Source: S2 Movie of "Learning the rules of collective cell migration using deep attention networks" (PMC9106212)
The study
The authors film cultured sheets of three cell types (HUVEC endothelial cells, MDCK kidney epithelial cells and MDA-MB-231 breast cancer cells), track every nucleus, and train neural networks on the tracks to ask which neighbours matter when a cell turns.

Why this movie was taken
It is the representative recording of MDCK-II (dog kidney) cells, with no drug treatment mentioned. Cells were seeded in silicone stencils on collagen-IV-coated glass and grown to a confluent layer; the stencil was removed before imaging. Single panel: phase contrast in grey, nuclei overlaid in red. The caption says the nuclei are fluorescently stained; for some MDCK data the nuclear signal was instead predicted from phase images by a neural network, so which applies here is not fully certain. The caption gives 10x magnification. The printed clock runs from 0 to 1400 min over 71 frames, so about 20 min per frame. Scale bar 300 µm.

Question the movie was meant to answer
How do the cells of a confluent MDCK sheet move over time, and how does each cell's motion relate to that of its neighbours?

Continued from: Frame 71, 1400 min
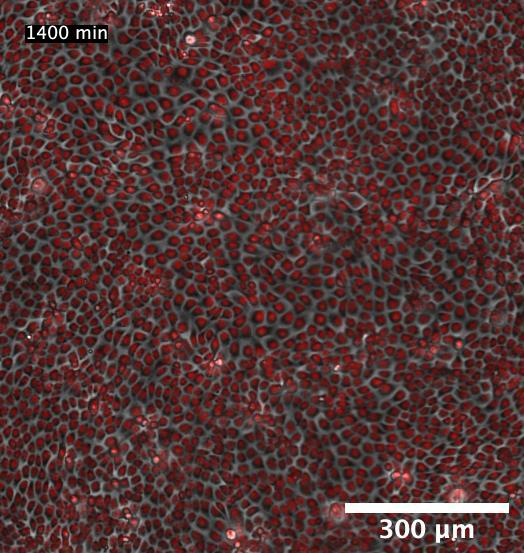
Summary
MDCK-II cells crawl on collagen IV while junctions tie them into one sheet, so a pull or turn by one cell strains its neighbours. The sheet is already confluent and uneven in density at 0 min and stays essentially continuous, with only doubtful dark spots at 540-600 min that soon fill in. It first moves slowly, about 12-15 µm per hour, in small streams whose headings change. From about 200-300 min these streams link into a clockwise swirl spanning the roughly 1 mm field, and from about 440 min the swirl also spreads outward, by about 5-6% in area per hour, at about 20 µm per hour. The swirl persists to 1400 min while the spreading weakens after 1300. Density is traded locally: cells pack where flow converges and broaden where it diverges, and most crowding relaxes within hours. Overall density nevertheless rises from about 1,630 to 1,940 nuclei per mm² by 680 min, then stays at 1,830-1,940 although tissue flows out, so division must outpace loss, even though no single division is proven here. The sheet is still fluid at 1400 min; in a companion recording from the same dataset, flow stops by about 2,200 min as the tissue becomes densely packed.

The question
Partly answered. Cells move with their neighbours, and coordination grows: once overall drift is removed, velocities about 220 µm apart correlate at only about 0.1 in the first 8 hours but 0.3-0.4 later. Opposite headings in different regions are mostly the sides of one rotation; a whole-field rotation and expansion accounts for about 30% of the flow at first and about 70-75% after 800 min. This is not image rotation or stage drift, because a bright body near the top stays almost fixed while cells pass it. Other MDCK sheets released from stencils also form millimetre-scale vortices, which were modelled as feedback between cell polarity and tissue flow (PMC7498264). Stretched cells between parting cohorts at 600 min suggest mechanical coupling through junctions. Whether neighbours ahead, beside or behind determine a cell's turn cannot be judged; that needs the tracks and the trained networks.

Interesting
The swirl turns around a slow hub near or just right of the field centre, where cells broaden at about 1140 min. I am confident of the flow, less so of its cause, since the tissue edges are not shown. Image the whole tissue, vary stencil size and block division.

A nearly fixed site near the top: a raised clump, later a rounded bright cell, stays within about 30 µm from 0 to 1400 min while other bodies travel over 100 µm. It could be a substrate adhesion, a debris anchor or an extruded mass barely coupled to the layer. I am fairly sure of its position, but not that it is one structure. Image the collagen and integrin adhesions.

Transient spoke-like foci: cells gather inward and disperse, often within an hour or two (for example 1260-1360 min), usually without visible extrusion. These may be contractile pulses or abandoned extrusions. I am confident they form, less so of their cause. Image myosin and caspase reporters, then inhibit ROCK.

A bright-bordered structure above centre from about 1000 min encloses one nucleus whenever it is clear and reaches about 60 µm, so it is very probably a giant, perhaps polyploid, cell rather than a fluid blister. Measure its DNA content and label membranes.

